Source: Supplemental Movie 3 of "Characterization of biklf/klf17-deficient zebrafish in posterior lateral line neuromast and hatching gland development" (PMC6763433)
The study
The authors used CRISPR/Cas9 to make zebrafish lines with a disrupted klf17 gene, which encodes a zinc-finger transcription factor expressed in the blood island, hatching gland and lateral line. They examined early embryos for effects on several tissues. Earlier transient knockdown work with antisense morpholinos had suggested a role for klf17 in making the first (primitive) red blood cells, so blood was examined in the genetic mutants.

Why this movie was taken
It belongs to a set of three movies of blood at 36 hours post-fertilization: one wild-type embryo and two mutants. This one is a living embryo carrying two different mutant alleles, klf17 uy22/uy23 (a 20 bp deletion and a 28 bp insertion); the predicted proteins lack most coding domains, including the zinc fingers. It is a single panel that appears to be unstained transmitted light, with no visible fluorescent marker. No clock or scale bar is visible; frame interval, playback speed and view are not stated.

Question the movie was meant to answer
Are there moving blood cells in this mutant embryo at this stage, and if so, where and how do they move?

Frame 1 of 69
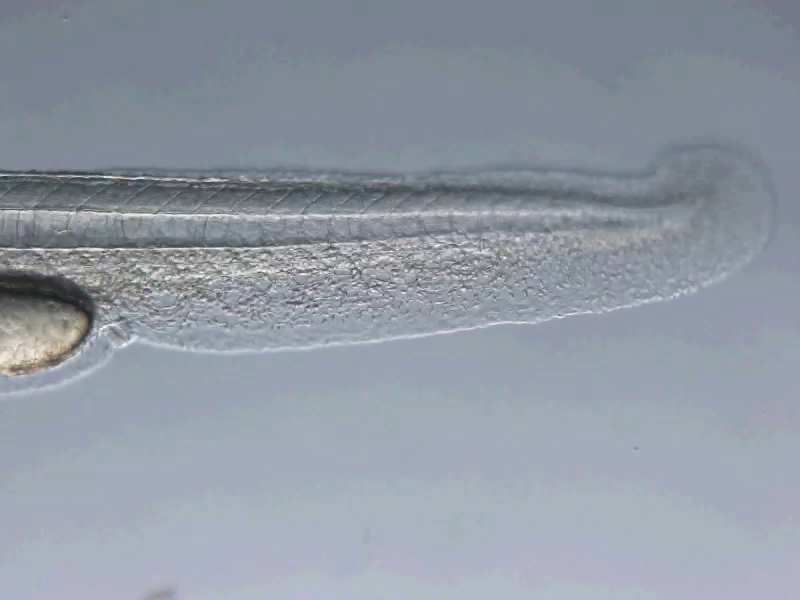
This is the tail of a living klf17 mutant embryo, where the heart normally drives the first red cells out along the dorsal aorta beneath the notochord and back through the caudal vein and its branching plexus. In wild-type zebrafish, these primitive erythrocytes arise mainly in the intermediate cell mass, under Gata1 and related factors, and begin circulating at roughly 24 to 26 hours, so by 36 hours the loop should be running. Morpholino work implied that klf17 helps make these cells; the movie tests whether an embryo predicted to lack the protein's zinc fingers still has them in motion.

The body axis has formed well: oblique boundaries separate the muscle segments, large vacuolated cells fill the notochord, and the yolk extension ends near the cloacal opening, with the tail and its thin fin fold beyond. Between notochord and ventral fin, the tissue is densely packed with small refractile profiles, where the caudal vessels and blood-forming region lie. Some are probably blood cells, but mesenchyme and vessel-lining cells would look similar without a label. A still frame cannot show flow, so circulation remains an open question; displacement of individual cells along these vessel paths would settle it.

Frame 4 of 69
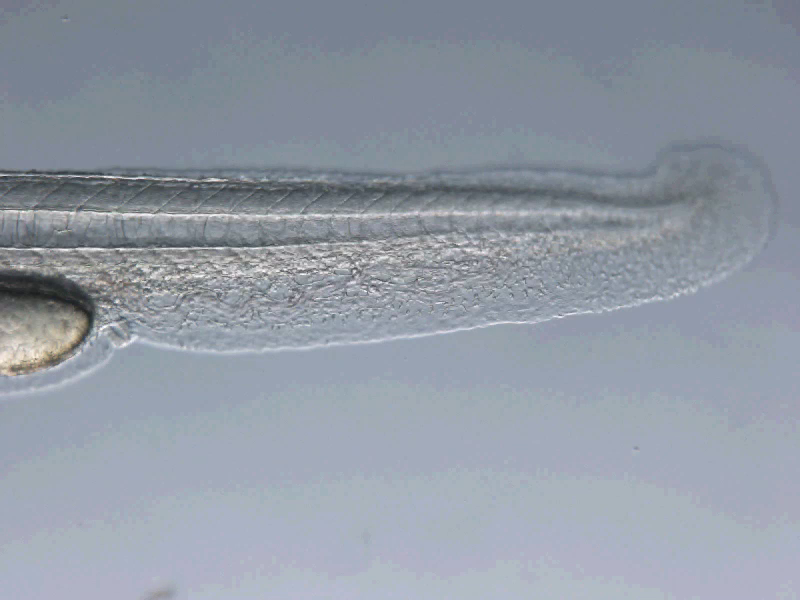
Blood cells are moving through the mutant's tail, and a first surge arrives. Beneath the notochord, the grains in the dorsal aorta shift tailward by about a third of a muscle-segment length between frames 1 and 2, while those in the caudal vein shift a similar distance toward the head. The aorta then loses its grains abruptly at frame 3, and the vein follows by frame 4, its grainy pattern giving way to winding, lengthwise contours about midway between notochord and ventral fin. The muscle-segment boundaries, notochord cells and fin edge hold still, so neither a twitch nor drift of the whole tail explains the change.

The simplest reading is that the heartbeat speeds cells up until they smear along their paths during exposure. Opposite directions in the two vessels are what a closed loop requires, out along the artery and back along the vein. Some contours may instead be walls of the plexus channels. The cells are unlabelled, so calling them red cells is an inference, and their number cannot be read.

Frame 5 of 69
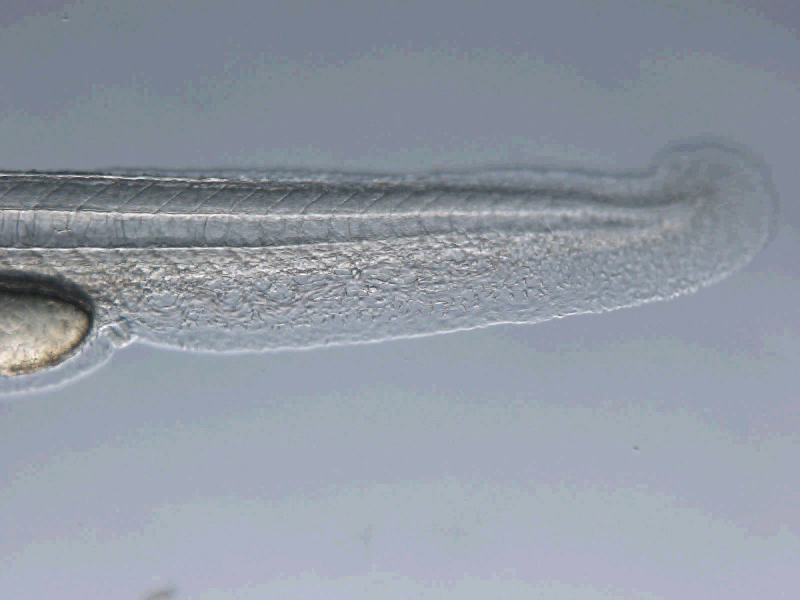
The caudal vein plexus is carrying blood through channels that divide and rejoin around islands of tissue, and flow in this frame pair is still fast. Behind the cloaca, several clear, rounded islands stay in place, as does a small refractile body further along the tail. Curved contours sweep beneath and between the islands, and fine profiles along them change. That combination fits a fixed scaffold with mobile cells passing around it. In other zebrafish embryos, the larger islands form mainly as venous sprouts fuse around tissue, while thin pillars across the lumen add smaller divisions (PMC10706262).

The aorta beneath the notochord is also smooth, so artery and vein are in the same fast phase. A bright, rounded profile stands out among the channels but has not measurably moved, so it could be a resident cell or a brief change in refraction. The smeared cells cannot be matched between these two frames, so they give no new direction reading; the outward arterial and returning venous shifts at the start of the movie remain the guide.

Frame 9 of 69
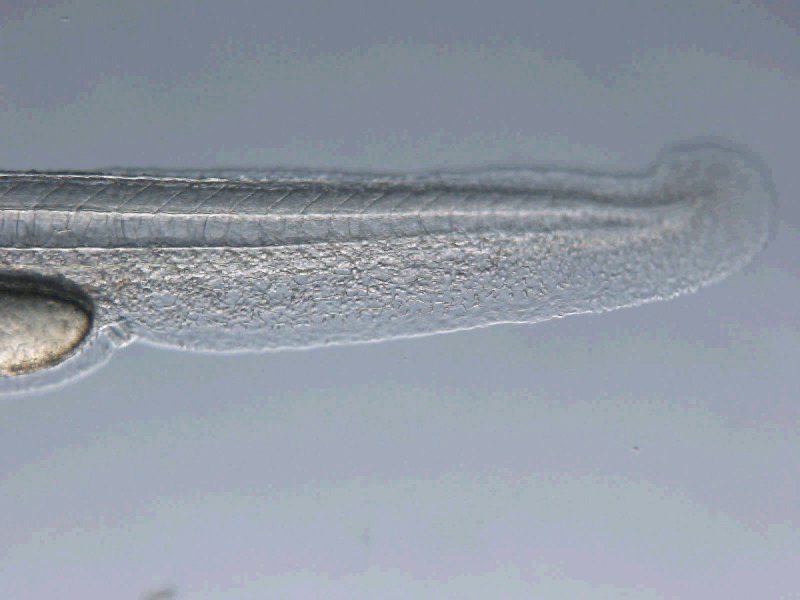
The mutant's caudal vessels carry blood in pulses, with cells streaming fast and then slowing. The long curved contours beneath and between the clear islands break up midway through the interval and end as short, separate grainy profiles, and the aorta beneath the notochord regains its grains over the same frames. The islands, the refractile body farther along the tail, the notochord and the fin edge all stay put, so neither tail movement nor a focus shift explains the change.

As flow slackens, cells again become traceable as a group: between frames 8 and 9 the aortic grains advance tailward by about a third of a muscle-segment length, and the venous grains move a similar distance headward. The contours that dissolve are therefore trails of moving cells, smeared along their paths during exposure; fainter edges that outlast them are probably vessel walls or island margins. In other embryos, venous flow at this age still carries some heartbeat pulsation. One rise and fall is not yet a rhythm.

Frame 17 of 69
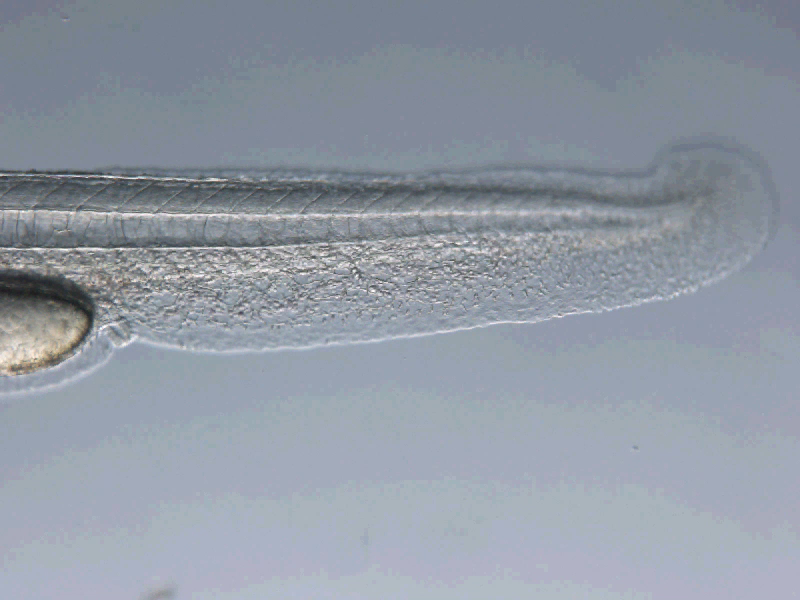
The heartbeat is probably pushing blood round this mutant's tail in surges, and a second surge passes here. The vessels begin with short, separate grains, consistent with slowed cells. The aorta turns smooth at frame 11, and the vein follows by 12, where scalloped contours reappear beneath and between the clear islands; both return to grains by frames 15 to 17. The contours form along much the same paths, while the notochord, islands and fin edge hold still, as expected if cells repeatedly streak through fixed channels.

The artery accelerating just ahead of the vein is what a pulse from the heart should do. The two onsets lie about eight frames apart; with no frame rate and no heart in view, I can't convert that to a heart rate. Grains again shift tailward in the aorta between frames 9 and 10 and between 16 and 17.

Mobile blood cells therefore exist without intact Klf17. In zebrafish embryos most circulating blood cells are primitive red cells (PMC10415360), so these probably are too. Their number remains unresolved.

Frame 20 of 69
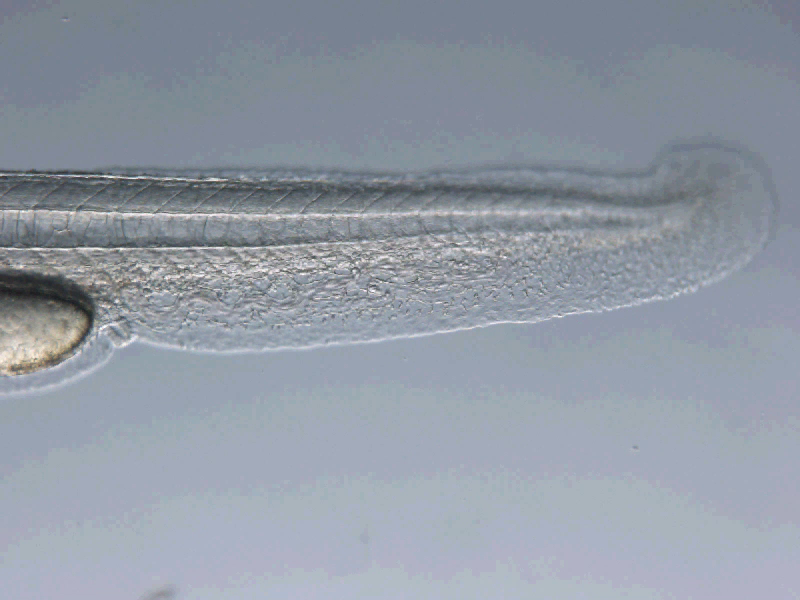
The heartbeat is probably driving a third surge of blood through the mutant's tail. Cells in the vessels start as separate, sharp grains, as expected when flow slows. The aorta beneath the notochord blurs first, at frame 18; by frame 19 the cells in the venous plexus have smeared into smooth arcs beneath and between the clear tissue islands, and the arcs persist at frame 20. The artery leads the vein by about a frame, as it should if the pulse arrives from the heart. This onset comes about seven frames after the last, so the repeated spacing now suggests a rhythm. The change from grains to arcs within about one frame fits abrupt acceleration as a pressure pulse arrives.

The small profiles closer to the ventral fin, probably stationary mesenchyme, stay crisp while the vessels blur. That selectivity favors real flow over video refresh or defocus. A bright rounded profile again stands out in the plexus without moving, so it is more likely a resident structure than a passing blood cell.

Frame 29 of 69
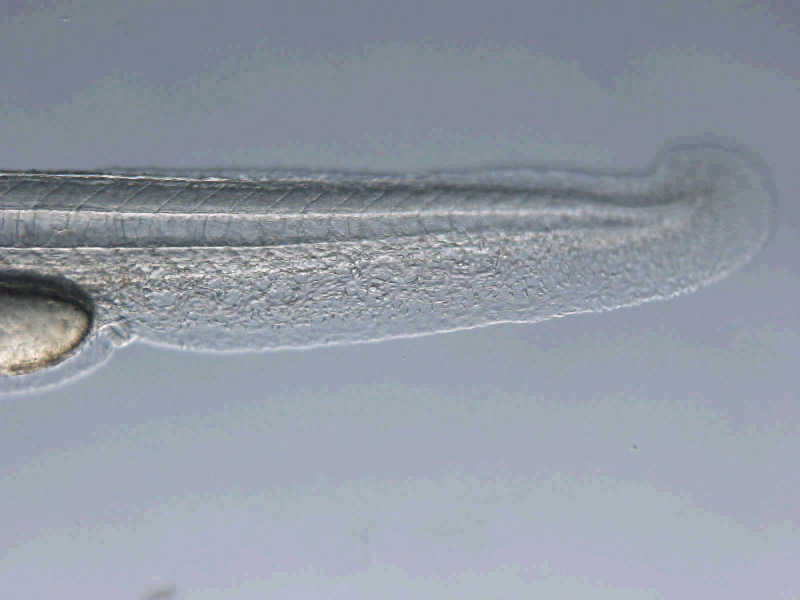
The mutant's heart is probably still driving the tail circulation, as a third surge dies away and a fourth arrives. Blood cells streak through the venous channels until about frame 21 and slow into short, separate grains by frames 23 to 25. The aorta turns smooth again at 26 and the vein by 27, with scalloped arcs still present at 29. The onset comes about eight frames after the last, so the rhythm holds within a frame. Streaks appear within about a frame but fade over a few, as expected if each pressure pulse accelerates cells abruptly and drag then slows them.

During the slack phase, between frames 24 and 25, grains in the aorta step tailward while those in the winding vein step headward, each by about a third of a muscle-segment length. Cells are therefore still moving when flow is slowest; they do not stop between beats. If each surge is one heartbeat, at the roughly two to two and a half beats per second typical of this age, the camera ran near 15 to 19 frames per second, a plausible rate but only a guess. Cell number remains unreadable.

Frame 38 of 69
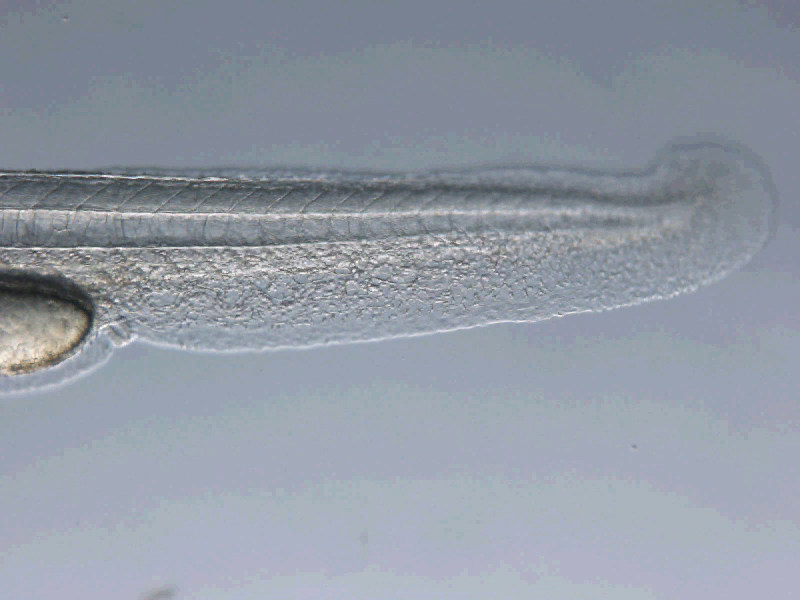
The mutant's tail circulation completes its fourth surge and receives a fifth, so perfusion persists without visible weakening. Cells that streaked around the clear islands return to short, separate grains by about frame 32. The aorta then smooths at 33 and the vein at 34, where scalloped trails return; these lose definition by 36 to 37 and break into grains again by 38. The notochord and fin edge stay fixed throughout.

The onset falls about seven frames after the last. Video compression cannot easily account for this, because the rhythm is confined to the vessels and absent from the notochord, and because artery and vein switch about a frame apart. The grains also travel: between frames 31 and 32 they move tailward in the aorta and headward in the vein.

Losing intact Klf17 therefore has not prevented mobile blood cells, a working artery-to-vein loop or a perfusable venous bed here. Whether red cells are fewer than in wild type remains unresolved.

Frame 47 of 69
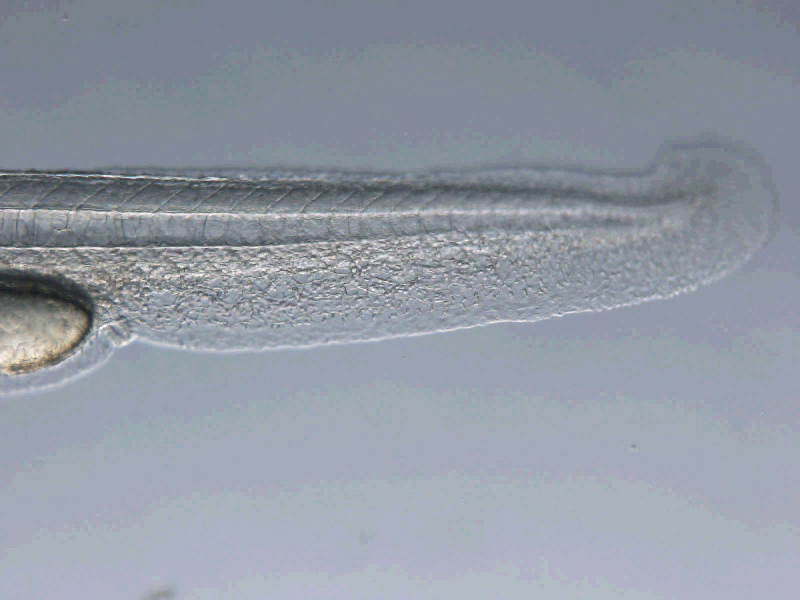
The mutant's tail circulation receives a sixth surge, much like the earlier ones. Blood cells are separate grains through frame 39, and they are still moving then, tailward in the aorta and headward in the vein. The aorta turns smooth at 40, curved trails reappear in the vein at 41, the scalloped arcs are clearest at 42 to 43, and grains are back from 45 to 47. The notochord and ventral fin edge stay fixed. The onset follows the last by about seven frames.

Moving cells are confined to the aorta, the winding vein and the side channels of the plexus, with none evident in the tail-tip fin fold. That fits blood confined to vessels, since the fold has no vessels at this age in other embryos.

If these are red cells, as most circulating cells are at this stage, the mutant can make and release at least some of them. Related Klf factors probably help cover for the loss: klf17 single mutants have normal circulation at two days, whereas embryos lacking both klf1 and klf17 have fewer circulating red cells (PMC10415360). This movie cannot test that, and it gives no cell count.

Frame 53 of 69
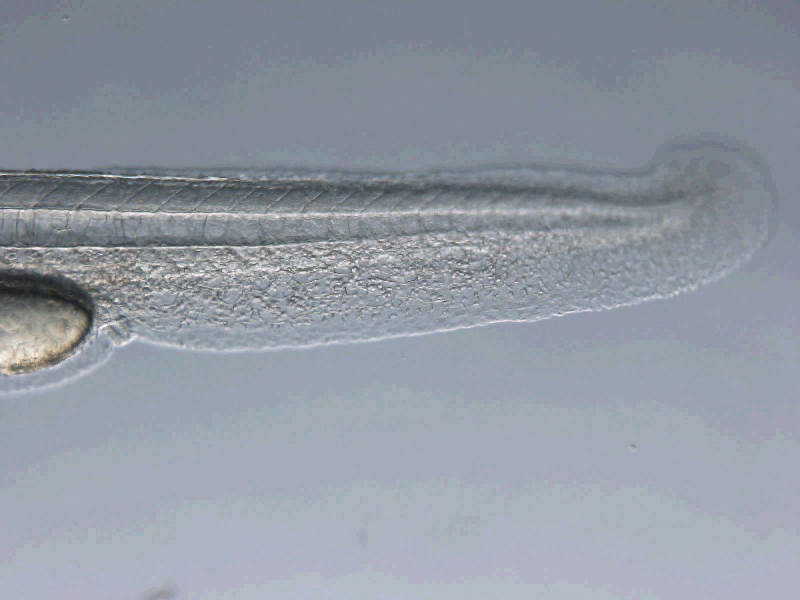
The mutant's tail circulation receives a seventh surge, and perfusion shows no visible decline. The aorta loses its grains at frame 48, and in the plexus separate grains give way to curved trails beneath and between the clear islands by 49. The trails are clearest at 49 to 50, already breaking up at 51 and mostly grains by 52 to 53, while the notochord and ventral fin edge stay fixed. As flow eases, the aortic grains step tailward again between 52 and 53.

A rounded body in the upper plexus keeps its place throughout while the texture around it changes. This strengthens the view that it is a resident or attached cell, perhaps a macrophage or part of the vessel lining, rather than a passing red cell.

The tail's intact form says little about blood supply, because zebrafish embryos this young can get enough oxygen by diffusion even without red cells. The moving cells therefore remain the main evidence for blood here; their number and exact identity stay unresolved.

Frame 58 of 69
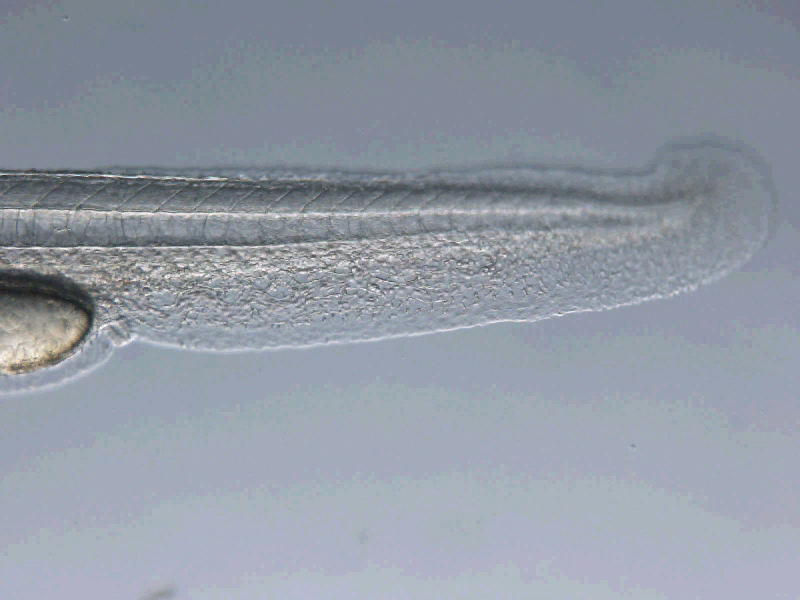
The mutant's heart probably delivers an eighth surge to the tail. Blood cells are short, separate grains at frame 53. The aorta smooths at 54, and cells in the plexus then draw out into scalloped trails around the clear islands at 55. The trails are most continuous at 55 to 56, and by 58 grains have largely returned to both vessels, although some curved edges remain traceable. Segment boundaries, notochord and ventral fin edge hold still.

This onset follows the last by only about six frames, so the spacing now ranges from six to eight. A heartbeat can vary that way, whereas a fixed video-refresh cycle should not, which favors a biological source. The aorta again leads the vein by about a frame, which a change in the whole picture would not produce.

The recurring routes suggest that the channels stay open between surges. Cells smear too much in these frames for a new direction reading, and red cell number remains unresolved.

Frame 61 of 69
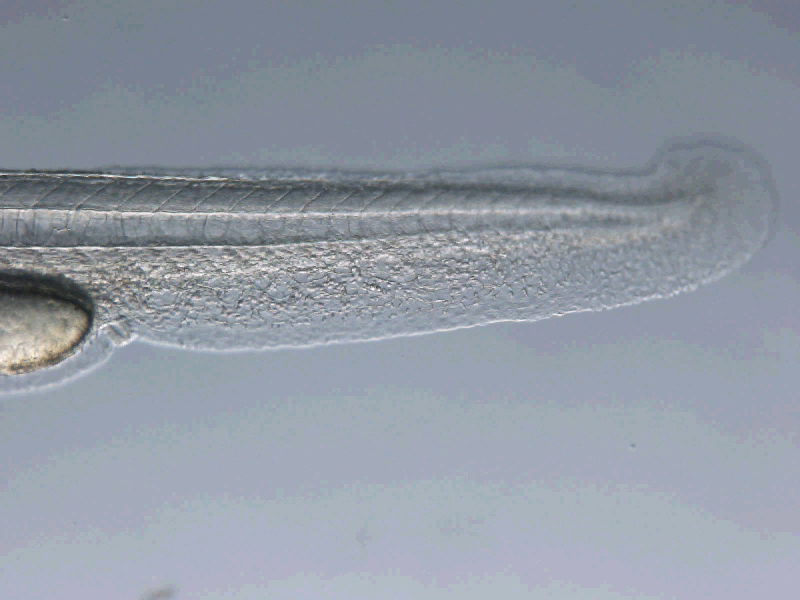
The mutant's tail circulation is coming off its eighth surge, with blood cells slowing in channels that stay open. The remaining trails around the clear islands shorten after frame 58, and by 60 to 61 most of the plexus is separate grains again. The slowed cells keep moving: between frames 59 and 60 the grains advance tailward in the aorta and headward in the vein. At 61 the aorta begins to lose its grains while the vein has not yet changed, probably the leading edge of the next surge. The slowing takes a few frames, as in earlier cycles, consistent with flow easing in a low-pressure venous net.

Thin edges around several islands remain traceable even as the texture beside them breaks up, so they are probably vessel walls or island margins, with transient trails added during surges. The rounded body in the upper plexus and a refractile cluster just beside it also stay put, supporting resident or attached cells rather than freely flowing blood.

The group movement gives direction, but no single cell can be followed far enough to count red cells.

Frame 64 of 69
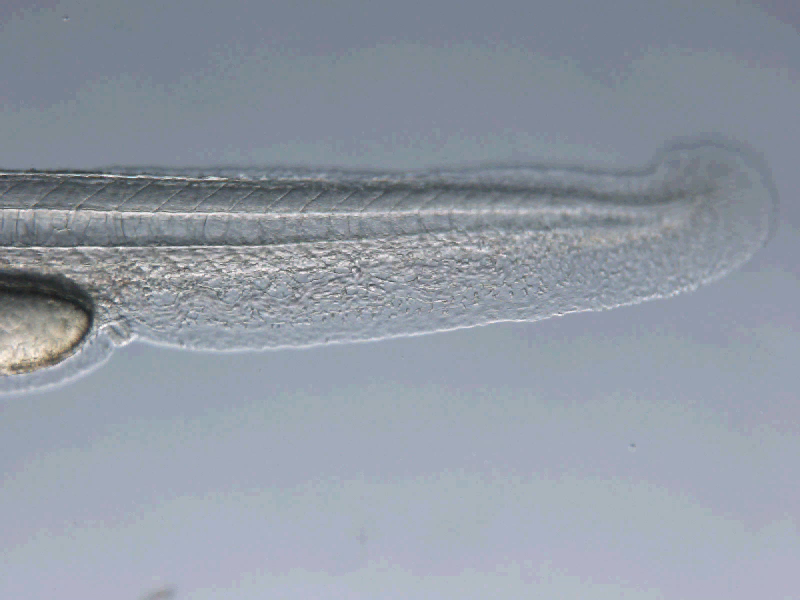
The mutant's heart probably sends a ninth surge through the tail, accelerating blood cells that had settled into separate grains in the vein at frame 61. The aorta is fully smooth by 62, as curved trails form beneath the clear islands, and by 63 to 64 these join into scalloped arcs. This onset comes about seven to eight frames after the last, so the spacing stays close without being exact, as a slightly variable heartbeat would give.

The vein follows the aorta by about a frame, but within the plexus the trails appear almost together, with no visible front moving through it. A pressure pulse crosses a short vascular bed much faster than the cells do, so it could set them moving nearly at once. The small ventral profiles stay crisp, and the rounded body in the upper plexus keeps its place, again arguing against tail movement or defocus.

These fast frames give no new direction reading, and red cell number remains unresolved.

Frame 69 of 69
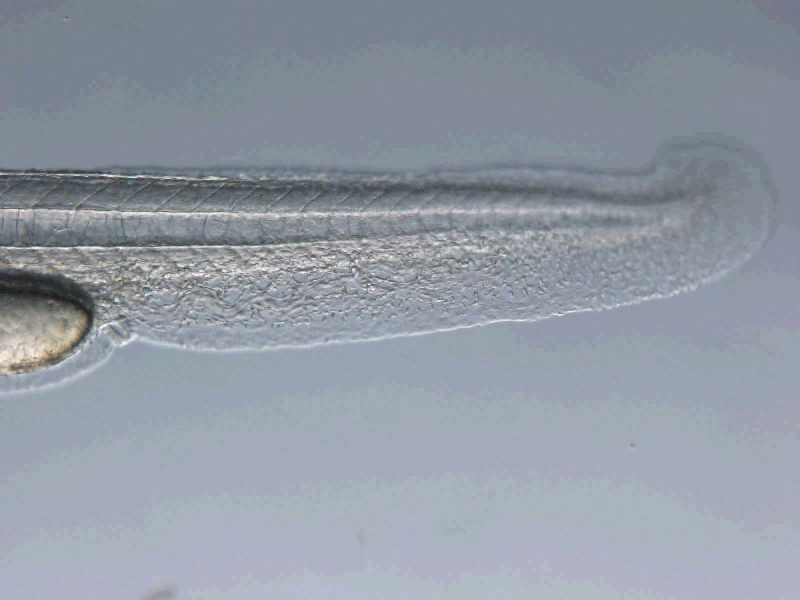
The mutant's heart probably sends a tenth surge through the tail, so perfusion lasts to the end of the movie. Blood cells still streak at frame 65 and slow into separate grains around the clear islands at 66 to 67. In that slack phase, between 66 and 67, the aortic grains step tailward by about a third of a muscle-segment length. The cells then draw out again from 68 into smooth, scalloped arcs at 69. The rounded body in the upper plexus and the fin edge stay put.

This onset follows the last by about six frames. Across all ten surges the spacing averages a little over seven frames, so the guessed frame rate becomes roughly 14 to 18 per second, if each surge is one heartbeat.

The best reading is that blood cells circulate out along the aorta and back through a branching venous bed, pulsing with each beat, without intact Klf17. The protein is therefore probably not essential for making all primitive blood. Red cell number stays unresolved; a modest shortage would need cell counts or a red cell marker in mutants and wild type.

